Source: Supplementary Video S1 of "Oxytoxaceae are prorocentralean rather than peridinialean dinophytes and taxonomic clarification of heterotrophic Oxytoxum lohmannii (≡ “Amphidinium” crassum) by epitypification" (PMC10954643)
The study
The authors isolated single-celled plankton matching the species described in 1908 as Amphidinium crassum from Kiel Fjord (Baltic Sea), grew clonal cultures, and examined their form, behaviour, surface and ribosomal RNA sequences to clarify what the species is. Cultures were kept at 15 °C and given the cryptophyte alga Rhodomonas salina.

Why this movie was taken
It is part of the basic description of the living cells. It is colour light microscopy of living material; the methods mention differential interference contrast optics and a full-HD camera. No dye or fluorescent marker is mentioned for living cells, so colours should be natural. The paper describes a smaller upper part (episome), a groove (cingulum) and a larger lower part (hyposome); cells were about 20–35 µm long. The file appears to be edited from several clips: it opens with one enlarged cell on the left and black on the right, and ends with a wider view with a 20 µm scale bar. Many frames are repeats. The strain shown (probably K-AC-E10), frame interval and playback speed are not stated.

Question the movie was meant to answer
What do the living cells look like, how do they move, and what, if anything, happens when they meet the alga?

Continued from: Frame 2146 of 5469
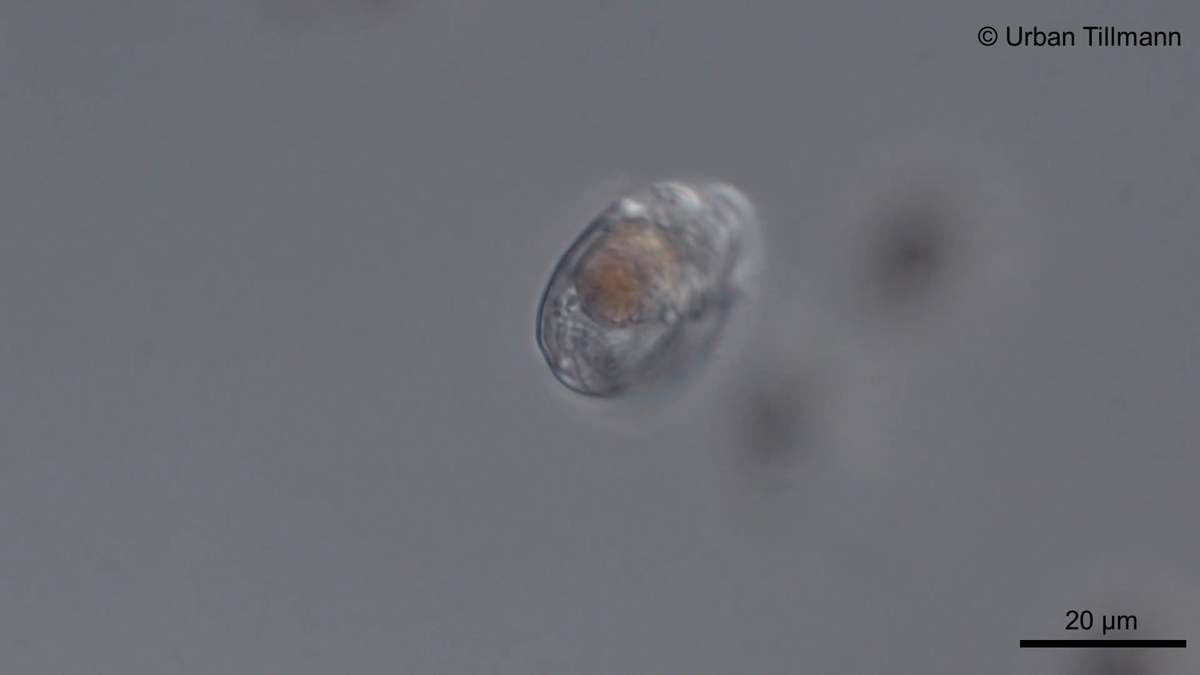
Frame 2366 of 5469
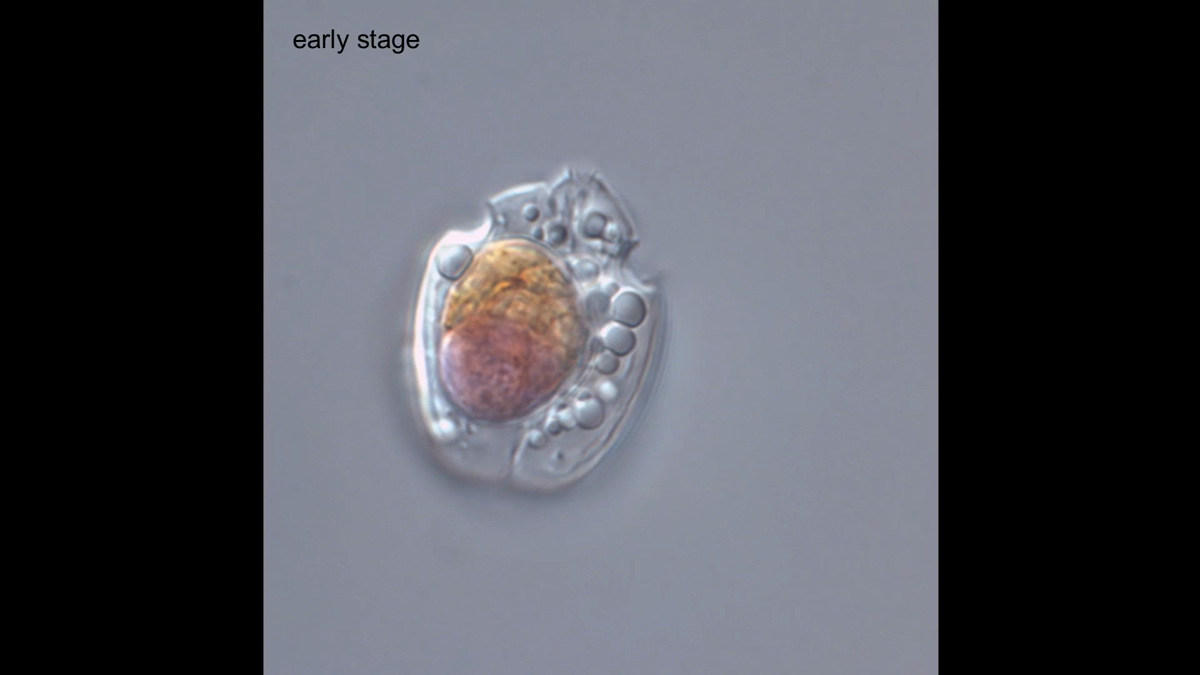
These dinoflagellates continue to swim as joined pairs, with the meal still wholly in one partner. The blurred part beside the last cell moves with it and proves to be a partner at another depth. Later views show two lobes of similar size, about 22–24 µm long, in changing orientations; the cleft shows no convincing advance. A golden vacuole about 10–11 µm across sits in one lobe, while the other has only colourless contents. The earlier views showed a redder meal, so this may be a different pair. Equal lobes suit late division, in keeping with the movie's heading.

The single cell labelled "early stage" therefore begins a division series. A short line enters its hyposome from a small notch at the rear, and may be the starting furrow or just the sulcus. The vacuole lies mainly to one side of it, with globules on the other, so the unequal split may be set early. Its pink rear half perhaps keeps intact phycoerythrin that the golden half has lost, or the halves are two meals.

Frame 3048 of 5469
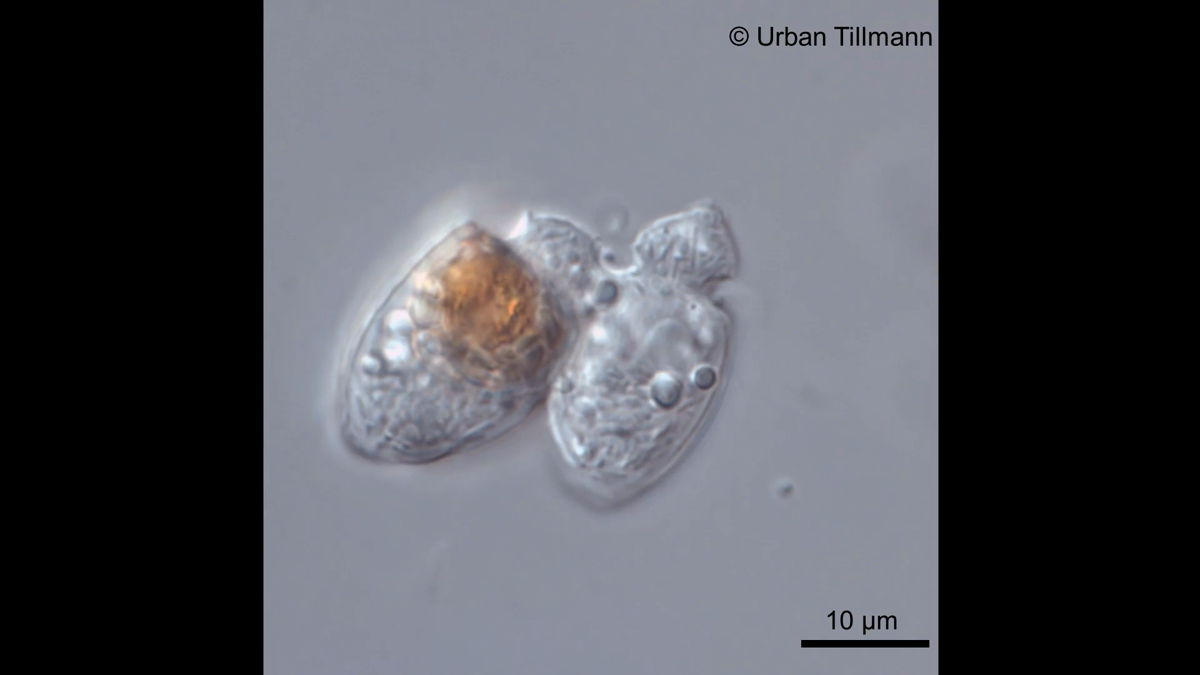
These dinoflagellates appear to divide by widening, then splitting lengthwise or obliquely into two slim cells, only one of which receives the meal. Three separate cells stand for the stages, so no single cell completes division on screen. The early cell, about 20 µm wide, keeps its golden and pink halves sharply separated through slight focus shifts, which suits two distinct contents.

The next cell is about 32 µm wide with one 14 µm vacuole. At one face an oblique boundary marks off a lobe rich in globules, yet deeper in the cell looks undivided. That boundary is probably a furrow entering from the surface, though it could be a sulcus.

In the last pair, labelled "late stage", each partner seems to have its own episome, and they stay joined near the front. Worm-like strands fill both rear halves, so each probably holds its own nucleus after mitosis. The meal-free partner, about 12–13 µm wide, resembles the earlier slim, empty cell, strengthening the daughter explanation.

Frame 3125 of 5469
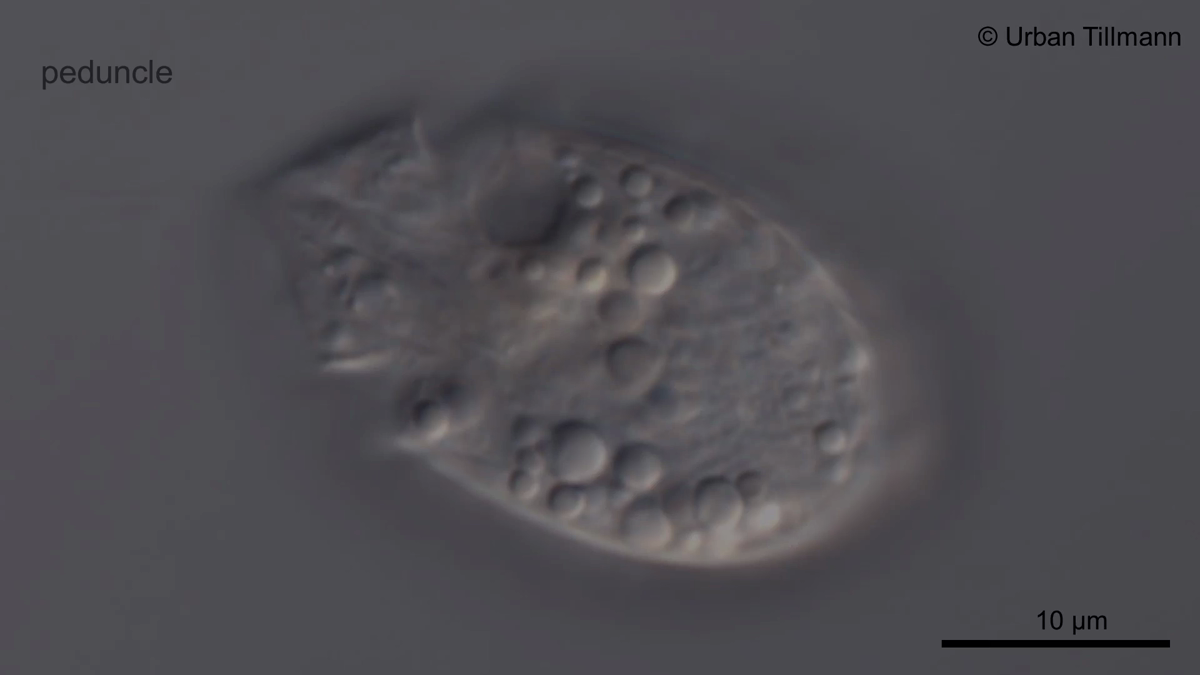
The two partners stay joined near the front while focus passes through them, and the cleft makes no visible advance. The meal proves to be a single, sharply bounded vacuole about 11 µm across, pressed toward the shared side but wholly within one partner. When that cell's margin is sharp, the meal-free partner is blurred, so the two lie at different depths, as an oblique split would leave them. Globules replace the strands in the fed cell's rear near this face, so the probable nucleus does not fill its full depth.

A separate cell, about 31 µm long, turns to feeding: the label says "peduncle", the extensible feeding tube that some dinoflagellates use to suck out prey contents, as *Phalacroma* does with a ciliate (PMC6843895). No tube can be made out at this first depth; a rounded knob about 2 µm wide by the cingulum looks like one more globule. No prey is attached. Many clear globules suggest good reserves, but the image is dimmed by the clip change, so a pale meal could be missed.

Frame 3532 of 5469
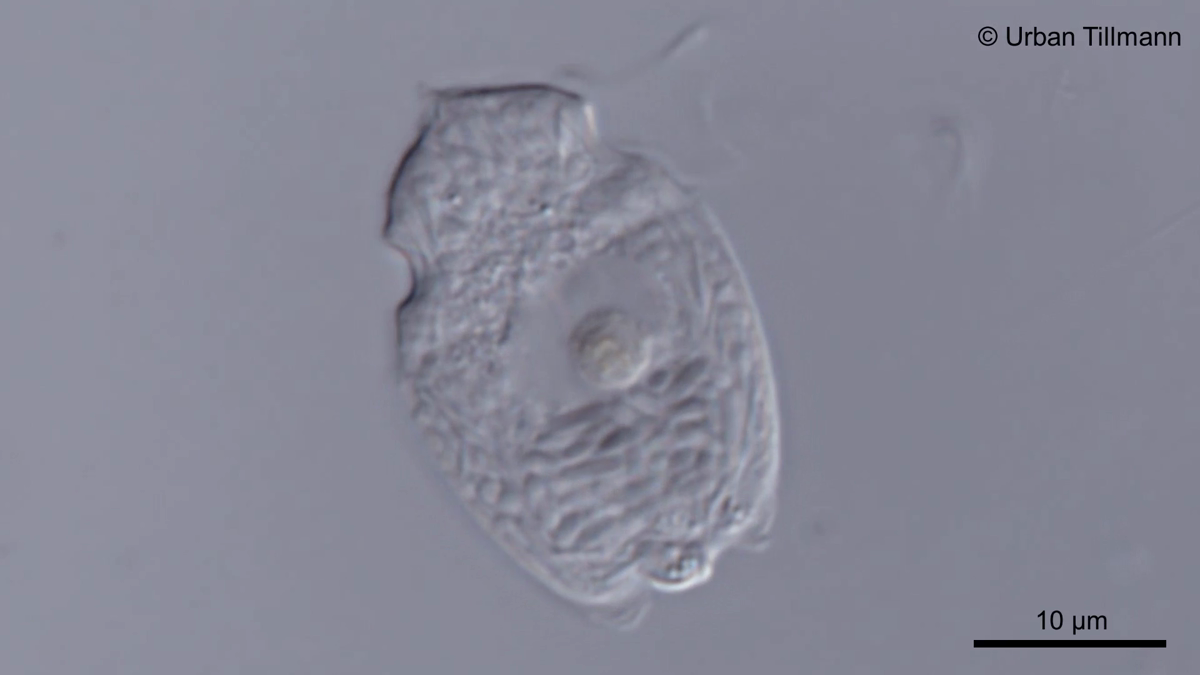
This dinoflagellate appears to keep its feeding tube at rest, because no prey is attached. The arrow marks a slender, double-edged strand, roughly 7–8 µm long, near one face. It reaches from the front of the hyposome across the cingulum into the episome, near the probable sulcus. It looks the same when that depth returns, so it neither extends nor retracts. A faint golden blur at mid-depth may be the meal I said could be missed.

A different cell follows, about 28 µm long and poor in large globules. Its pale, granular 4 µm sphere sits in a clear space about 8 µm wide, perhaps residue left in a digestive vacuole. Thick strands behind it suit condensed chromosomes. Granular material bulges about 3 µm from its rear, beside thin loose margins: this could be waste being expelled, but blebbing of a stressed or flattened cell is just as likely. Fine threads nearby may be flagella.

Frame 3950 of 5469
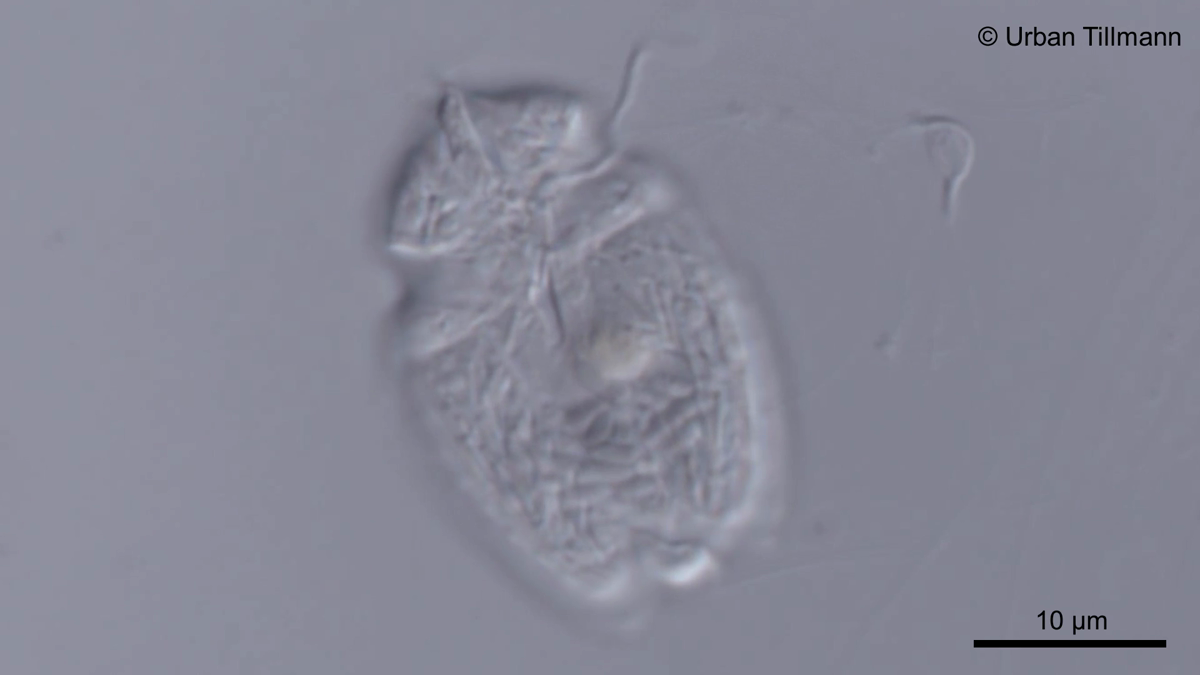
The dinoflagellate is barely moving as a body, yet its flagellum probably still beats: near the ventral face, a thread leaving the cingulum is hooked low beside the hyposome in one view and rises past the episome in a later one. Its feeding tube apparently stays at rest. The unlabelled arrow marks the front end of a double-edged strand, roughly 5–7 µm long, running from the cingulum–sulcus junction to the episome's front edge. It resembles the structure marked as the peduncle in the previous cell, and no prey is attached.

The rear bulge and pale sphere look the same when mid-depth returns, so I see no ongoing expulsion or digestion.

Straight rods 2–4 µm long crowd the hyposome near this face, while long, fine threads lie in the surrounding water. These are probably undischarged and discharged trichocysts, which dinoflagellates often fire under stress. My suggestion that the outside threads are flagella therefore holds mainly for the moving one; the fixed looped thread could be a shed flagellum.

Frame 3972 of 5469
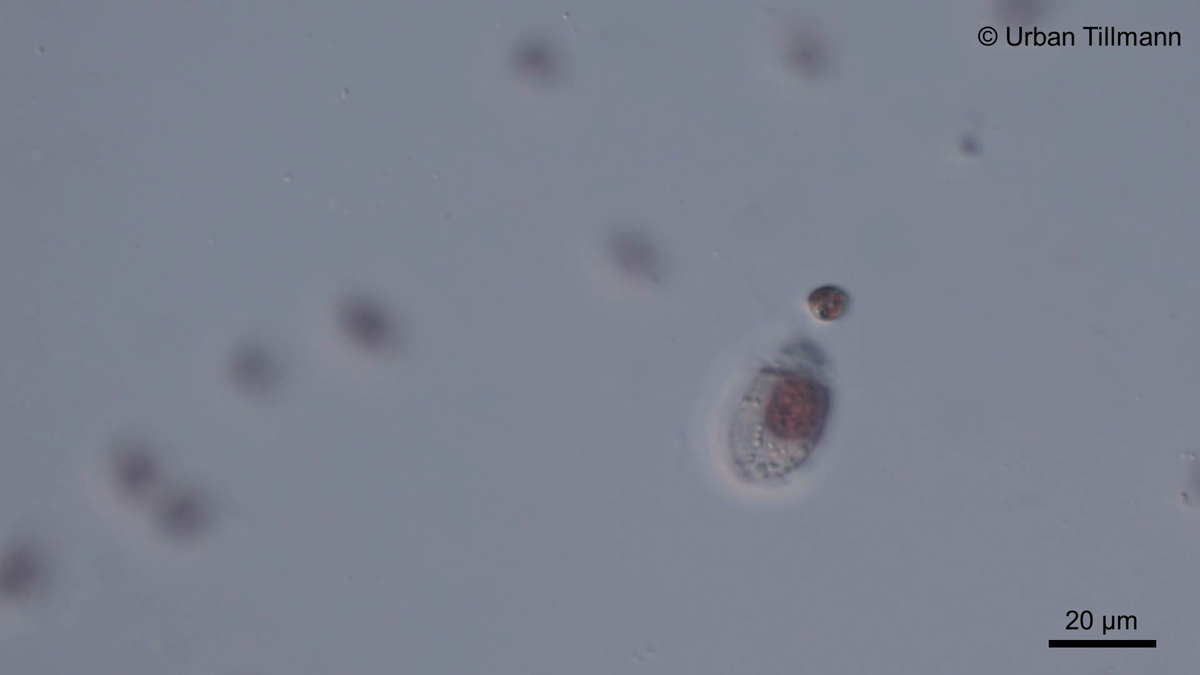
This dinoflagellate, a new individual in a wider view, appears to be facing possible prey while still carrying a full meal. A single *Rhodomonas*-like cell lies about 3 µm beyond the tip of its episome. Both are in focus while most other algae are blurred, so they share roughly the same depth and their closeness is real, unlike the earlier overlaps.

No peduncle or tether is visible across the gap, and neither cell moves in the few frames of this clip. Capture is therefore possible but not shown: some other dinoflagellates hold prey on a fine filament before feeding, and such a thread could go unresolved here. The alga is rounded and about 7–8 µm across, smaller than the earlier 11 µm ones, which may mean that it has rounded up under attack or is simply seen end-on. It keeps its pigment.

The predator's vacuole, about 12–13 µm across, is reddish throughout without a golden part, probably a recent meal. If this is an approach to feed, a full vacuole does not prevent it.

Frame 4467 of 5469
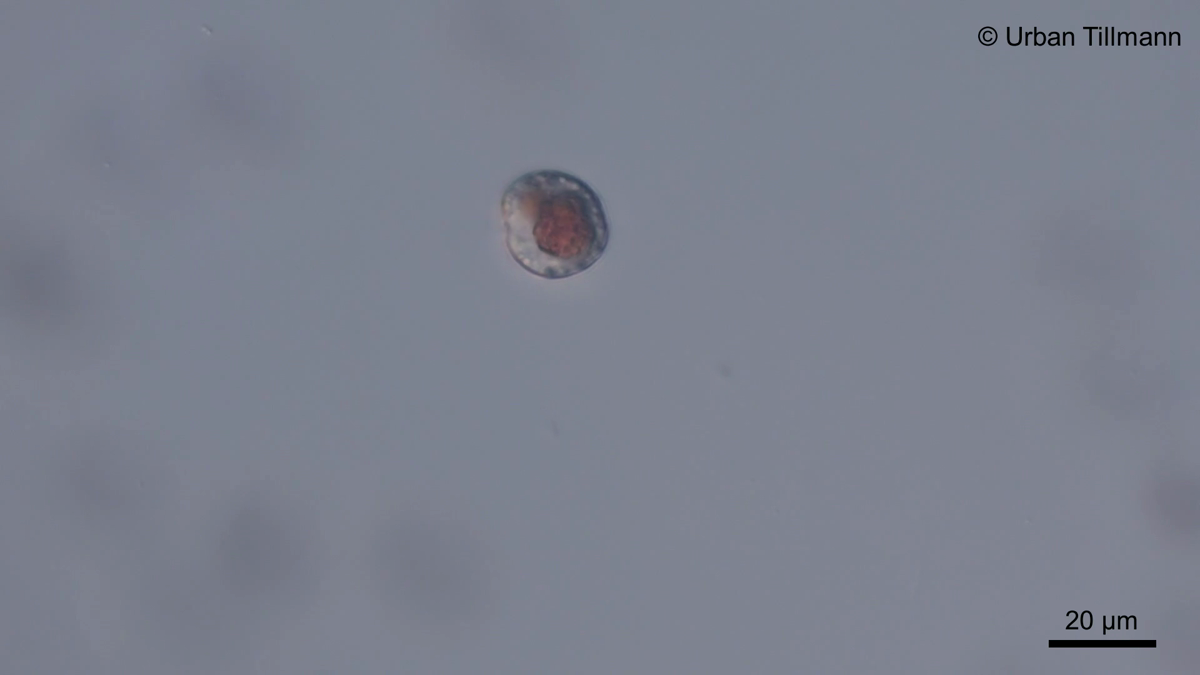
The dinoflagellate captures a *Rhodomonas* and drains it through a tube, although it already holds a large meal; the movie labels the clip "feeding on *Rhodomonas salina*". A faint strand first bridges the few micrometres between episome tip and alga. The alga is then held against the front of the episome and seen full length, about 11 µm. Next its pigment draws out into a tapering column, about 2–3 µm wide, that runs alongside the episome into the front of the hyposome, near the probable cingulum–sulcus junction. As the alga outside shrinks, a reddish body roughly 5 µm across forms beside the old vacuole. A small colourless, refractile remnant stays at the episome tip for a while and is then no longer seen.

Pigment passing along a narrow column and an empty remnant outside favour sucking out the contents (myzocytosis) over engulfing the whole alga. The column is probably the filled peduncle, and the first strand may be the same organ or a separate capture thread.

The longitudinal flagellum keeps undulating throughout. The new body stays distinct from the old vacuole, which supports separate meals as one source of two-part vacuoles. The final rounded outline probably reflects an end-on view, not swelling.

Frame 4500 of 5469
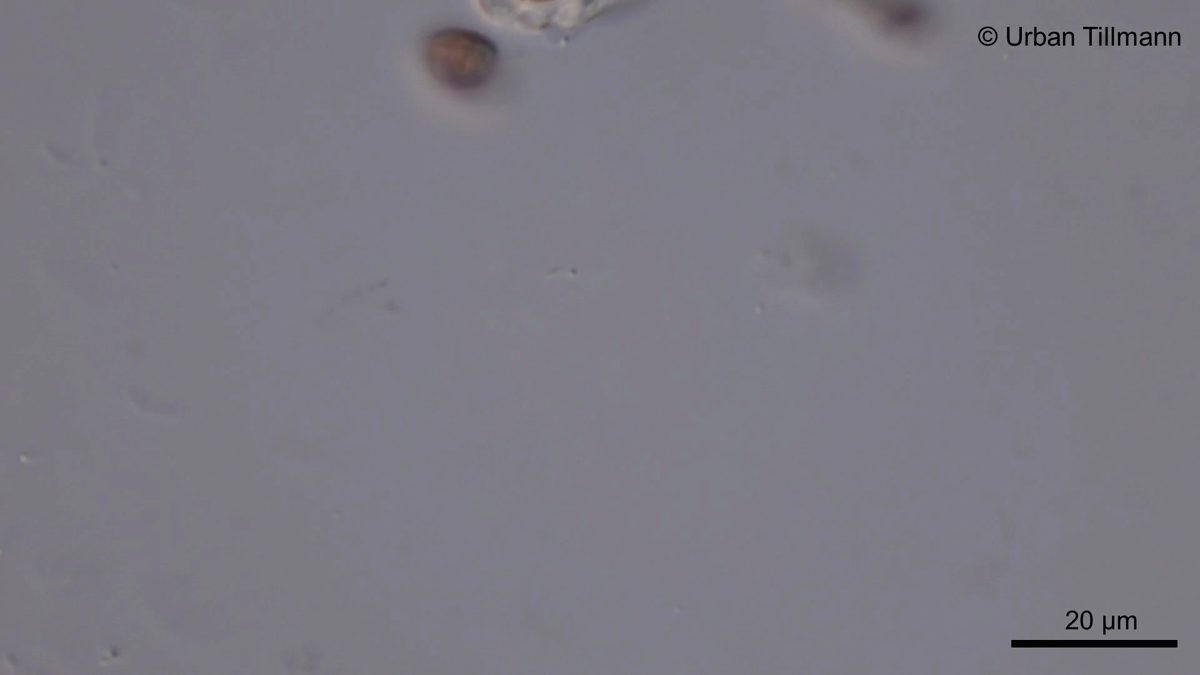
The cell that has just eaten keeps its large reddish meal as its clip fades. The smaller, newly filled body still shows as a paler patch beside it until the view dims. A second dinoflagellate carrying reddish material appears nearby, which suits an area still being searched by fed swimmers, though nothing links it to this prey.

A separate, closer clip then shows a *Rhodomonas* within a few micrometres of a pale cell packed with clear globules, probably another dinoflagellate cut off by the edge of view. The alga changes from an elongated profile about 10 µm long to a rounder one, while the neighbouring cell and a more distant alga barely move. It has therefore probably turned or tipped, either by its own flagella or because the predator is pulling it. A blurred dark body beneath it at first is probably a second, deeper alga, which makes the change of outline less certain. No tether or peduncle is visible, and the alga keeps its pigment.

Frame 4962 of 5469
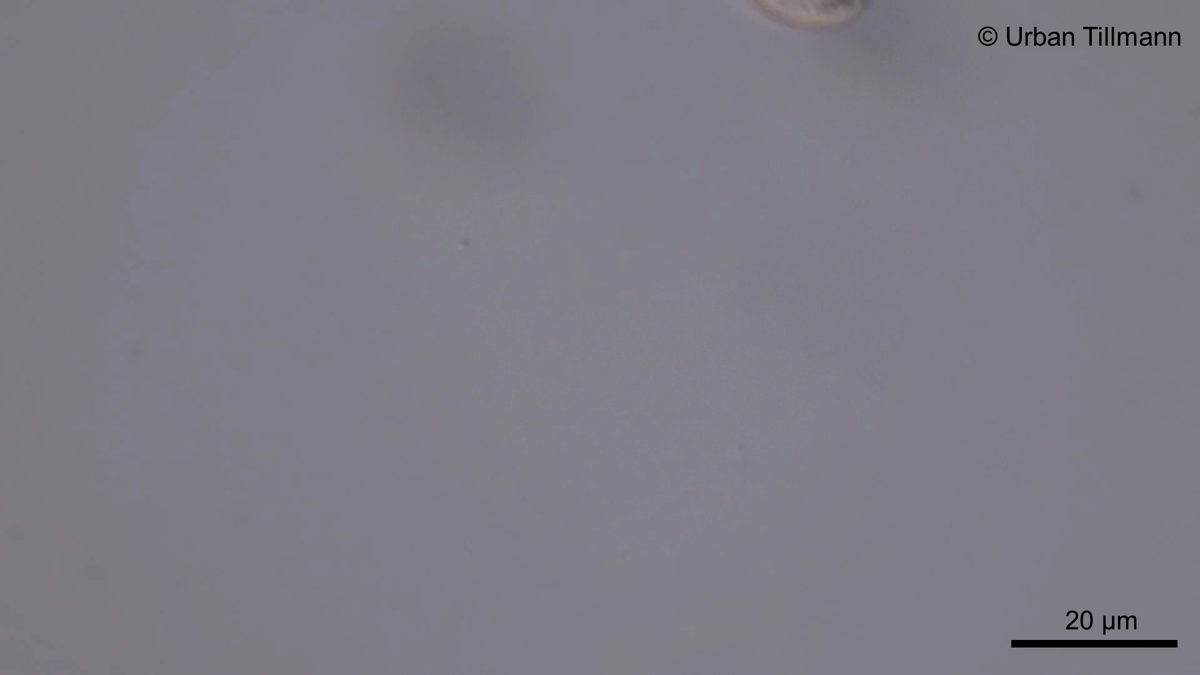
The dinoflagellate is feeding by tube, adding another *Rhodomonas* to a meal already about 13 µm across. The view shifts to reveal the cell I described at the edge last time: it was this well-fed predator, and what I called a pale cell was only its front end. A smaller golden body already lies in front of its main vacuole, so it may have fed before.

A pale strand about 4–5 µm long joins the episome tip to the nearer alga. When the predator backs off, that alga follows on the strand, end-on and about 5 µm wide, while a second, deeper alga keeps its place; the prey is therefore tethered. The alga is then brought against the side of the episome, and its pigment tapers into a narrow column running back to the hyposome. Only a clear knob with a few granules remains outside, while a lobed reddish mass reaches forward from the old vacuole. This supports sucking out the contents rather than engulfment. Whether the new pigment joins the golden body or stays separate is unclear.

The predator finally turns and swims out of view with its pigmented bodies inside.

